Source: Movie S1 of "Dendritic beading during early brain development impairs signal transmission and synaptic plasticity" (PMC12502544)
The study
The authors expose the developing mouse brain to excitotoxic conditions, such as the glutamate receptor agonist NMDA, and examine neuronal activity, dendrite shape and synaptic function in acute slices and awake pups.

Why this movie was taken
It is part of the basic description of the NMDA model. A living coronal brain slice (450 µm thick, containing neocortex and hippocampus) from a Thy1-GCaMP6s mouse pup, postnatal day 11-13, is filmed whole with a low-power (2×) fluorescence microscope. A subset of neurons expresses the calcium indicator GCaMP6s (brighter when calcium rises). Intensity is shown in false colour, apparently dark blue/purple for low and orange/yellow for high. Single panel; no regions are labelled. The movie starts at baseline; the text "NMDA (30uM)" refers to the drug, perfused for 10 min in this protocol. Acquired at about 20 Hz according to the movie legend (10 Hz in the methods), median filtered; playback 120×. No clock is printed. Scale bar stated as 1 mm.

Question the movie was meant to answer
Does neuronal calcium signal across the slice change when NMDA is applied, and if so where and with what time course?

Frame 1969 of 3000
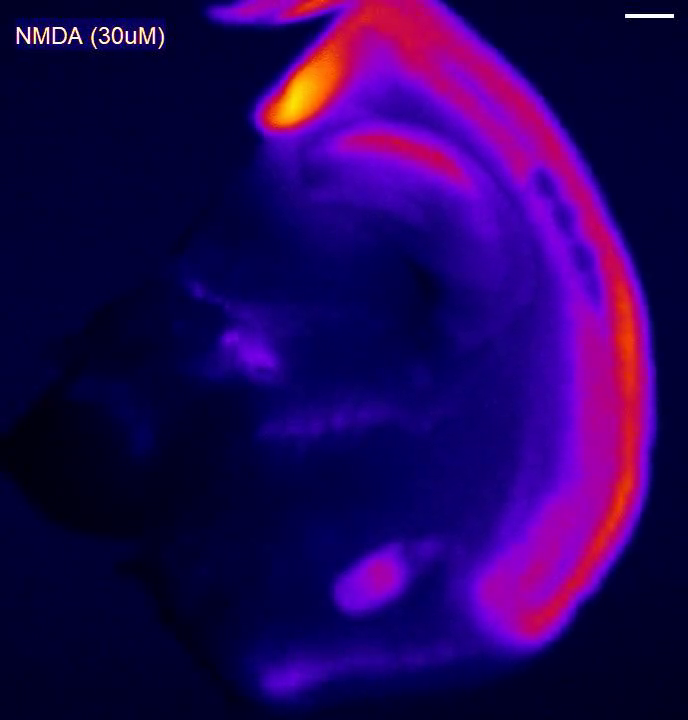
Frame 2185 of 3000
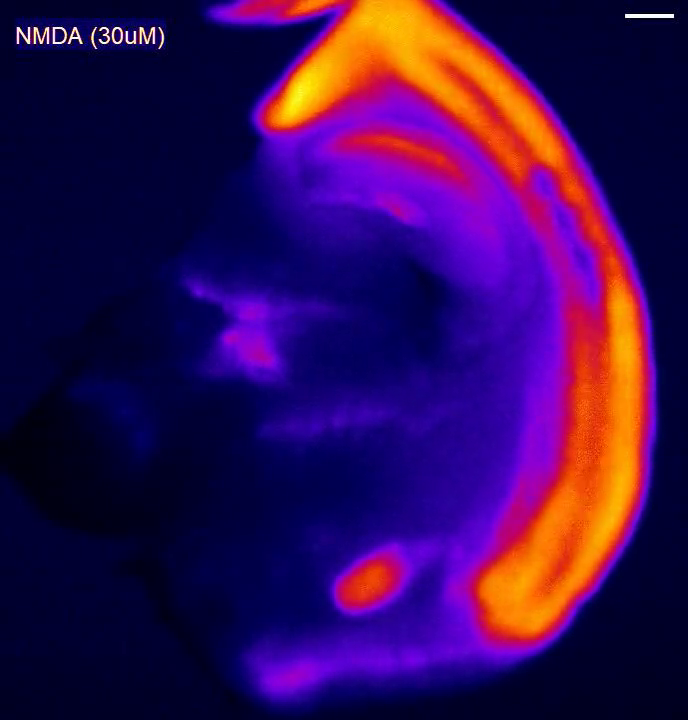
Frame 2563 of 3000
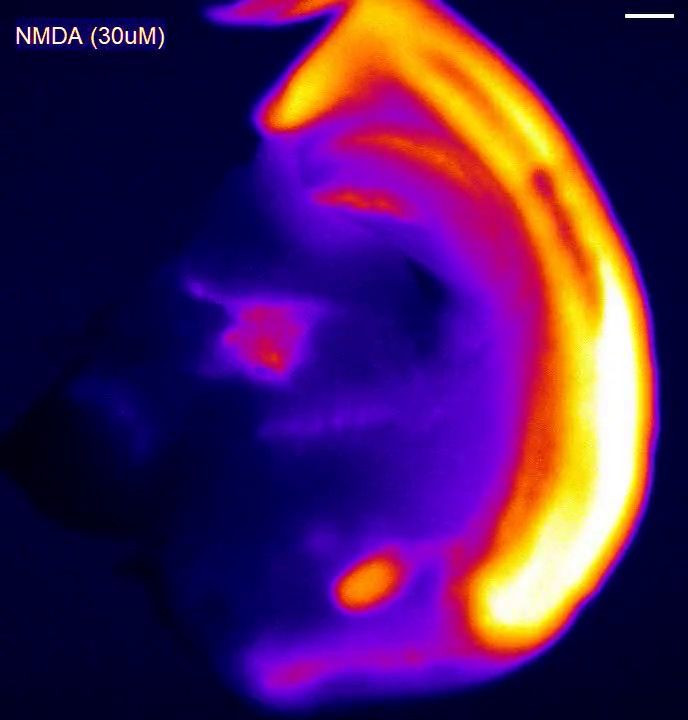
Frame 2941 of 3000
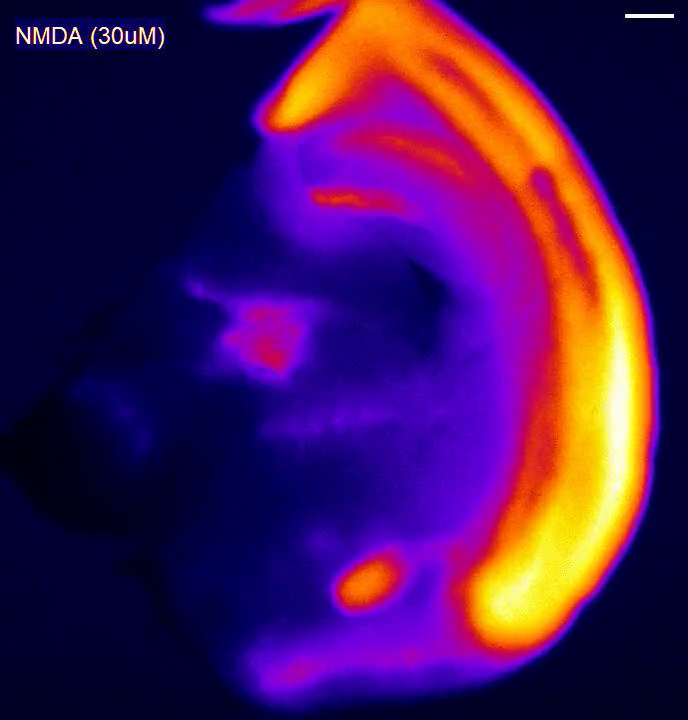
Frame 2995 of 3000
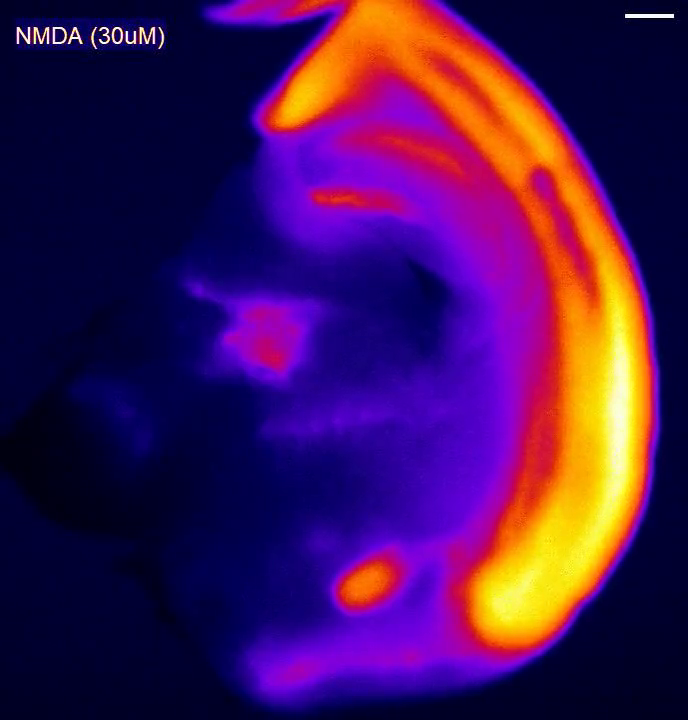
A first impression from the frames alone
A late second rise followed by a fall that sweeps ventrally while NMDA is still labelled as present. Seen: after the first plateau, dorsal and dorsolateral cortex rise again (about 2440-2510). A decline then progresses from dorsal to ventral, with the deep-layer peak moving ventrally ahead of it (about 2550-2730). The label stays on throughout. Inference: this resembles a slow self-propagating depolarization riding on an already loaded cortex, with receptor desensitization or channel inactivation behind it. A travelling change in swelling or light scattering is the main alternative. Uniform bleaching would not move, though bleaching or a drug gradient could add to the fall.

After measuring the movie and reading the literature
A second calcium wave creeps through drug-flooded cortex
In one filmed slice of young mouse brain, about a quarter of a minute after the upper cortex has filled with calcium under NMDA it brightens a second time, and the border between brightening and fading tissue moves inward from the surface and then part-way down the side of the brain while the drug is still on; what drives it was not measured.

First, the limits. This is one slice and one event. No electrical, potassium, scattering or calcium-insensitive signal was recorded with it, and none of the paper's other movies that I opened covers this phase (0 of 2). The movement is seen; its cause is untested.

When NMDA reaches this slice the neocortex flashes, then fills with calcium to a plateau by frames 2250-2360. I inverted the false colour and unrolled the cortex by depth and distance along the surface. Dorsal cortex dips slightly and brightens again, peaking at frames 2486-2526. A second peak is present at 47 of 48 dorsal sites, 18 of 21 measurable lateral sites, but only 7 of 18 measurable ventral sites, mostly tiny.

The event is ordered. Dorsally the deeper site peaked later in 30 of 30 neighbouring pairs, with almost no delay along the surface. Laterally the more ventral site peaked later in 13 of 13 pairs. Difference maps show a brightening band with dimming behind it, moving inward and then ventrally, to about 11.5 mm along the surface by frame 2771. The first fill has a different spatial pattern, which argues against a repeat of drug arrival. Drift and lamp changes are negligible. NMDA was applied for 10 min, so the fall is not washout.

A delayed, broadened copy fits better than a mixture of two fixed signals at 29 of 32 sites; it loses at all three sites at 10 mm. Onset is also faster and more synchronous than a simple wave, and just under the pia the decline does not sweep ventrally. At the 10 Hz implied by the published trace, front-normal speed is about 5 mm/min for the peak and just under 4 for the fall, against 2-5 for spreading depolarization.

The best reading, a little better than even, is a late stage of the spreading depolarization the authors already name, or a second weak one. Speaking against it, their DC trace from another slice has one drop and only a slight, later shoulder. Swelling or beading, and staggered local timing, remain possible.

The paper plots the double peak for S1, and weakly for CA1; I found no comment on it or map of its movement. The nearest paper opened, on anoxic depolarization, already shows laminar and lateral spread at similar vertical speed without calcium. What is left is a calcium map of a second stage in one slice: real, modest, and a new case of a known kind.

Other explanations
(1) Swelling or dendritic beading changing light collection or dye concentration, travelling after the first depolarization: about 22%. For: the paper finds NMDA beading; scattering waves in slices have the same geometry and comparable size (38.5% transmittance rise, then a fall attributed to swelling and beading). Against: negligible tissue motion. Not excluded, as there is no calcium-insensitive channel.
(2) Staggered local timing without propagation (layer differences in NMDA sensitivity, drug penetration through 450 um, calcium extrusion): about 17%. For: near-synchronous onset, growing stretch, and failure of the delayed-copy model at 10 mm. Against: strict order of sites, and timing unlike the first fill.
(3) Bath-flow gradient: about 4%; flow direction unknown. Delivery took under 30 s and the first fill has a different gradient.
(4) Bleaching, drift, lamp or display: about 2%. Bleaching cannot rise or move. Saturation is real in lateral and ventral middle layers (9,383 white full-resolution pixels at frame 2351); such sites were excluded, leaving 21 of 32 lateral and 18 of 32 ventral, so absence ventrally is established only for unsaturated sites.

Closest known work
All opened as passages, not in full.
NEAREST: PMC5736969 - anoxic depolarization in rat barrel cortex slices spreads vertically from layer 4 at 4.0 mm/min and horizontally at 1.7 mm/min, with a transmittance rise then fall. Same: laminar then lateral spread, similar vertical speed. Differs: oxygen-glucose deprivation, LFP and intrinsic light, no calcium, no second stage on a plateau.
PMC12502544 (source): double peak plotted, not mapped or discussed.
PMC5993812: slice spreading depression leads superficially, lags deep, 2-5 mm/min; K+ and electric fields.
PMC10676372: in vivo rat, top-down waves that stop at different depths; K+, electrodes.
PMC6907880: two-valley ('inverted saddle') DC shift is well documented; a model assigns the later valley mainly to NMDA receptors. Voltage, not calcium.
PMC10408042: NMDA receptors and calcium channels needed for ignition in mouse slices, about 2.5 mm/min.
PMC12867824: 3.7-5.8 mm/min in hypo-osmotic slices.
PMC11232372: neonatal GCaMP6s slices, NMDA puffs; no such wave in the passages read.
LEFT AS NEW: in one slice, a neuronal-calcium map of a second rise and its ordered decline during continuous NMDA. None of the ten searches' visible titles and openings described this; that is not proof of absence.

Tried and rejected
A simple dorsal-to-ventral wave: dorsally the peak is simultaneous along the surface and ordered by depth. A repeat of the first fill's drug-arrival pattern: different gradients. Sub-pial 93% threshold: converges on about 11 mm from both ends, so no sweep in that measure. Half-rise times in a check were contaminated laterally by the first rise and replaced by a check. SVD uninformative: three components hold 98%. My first mixture test used few sites and was repeated on 32: 29 favour delay, the 3 at 10 mm do not. Motion, lamp and frame jumps excluded. The ACC region in a check appears misplaced and was not used. Fig. 1C panel times do not all agree with the trace scale; the trace bar was used.

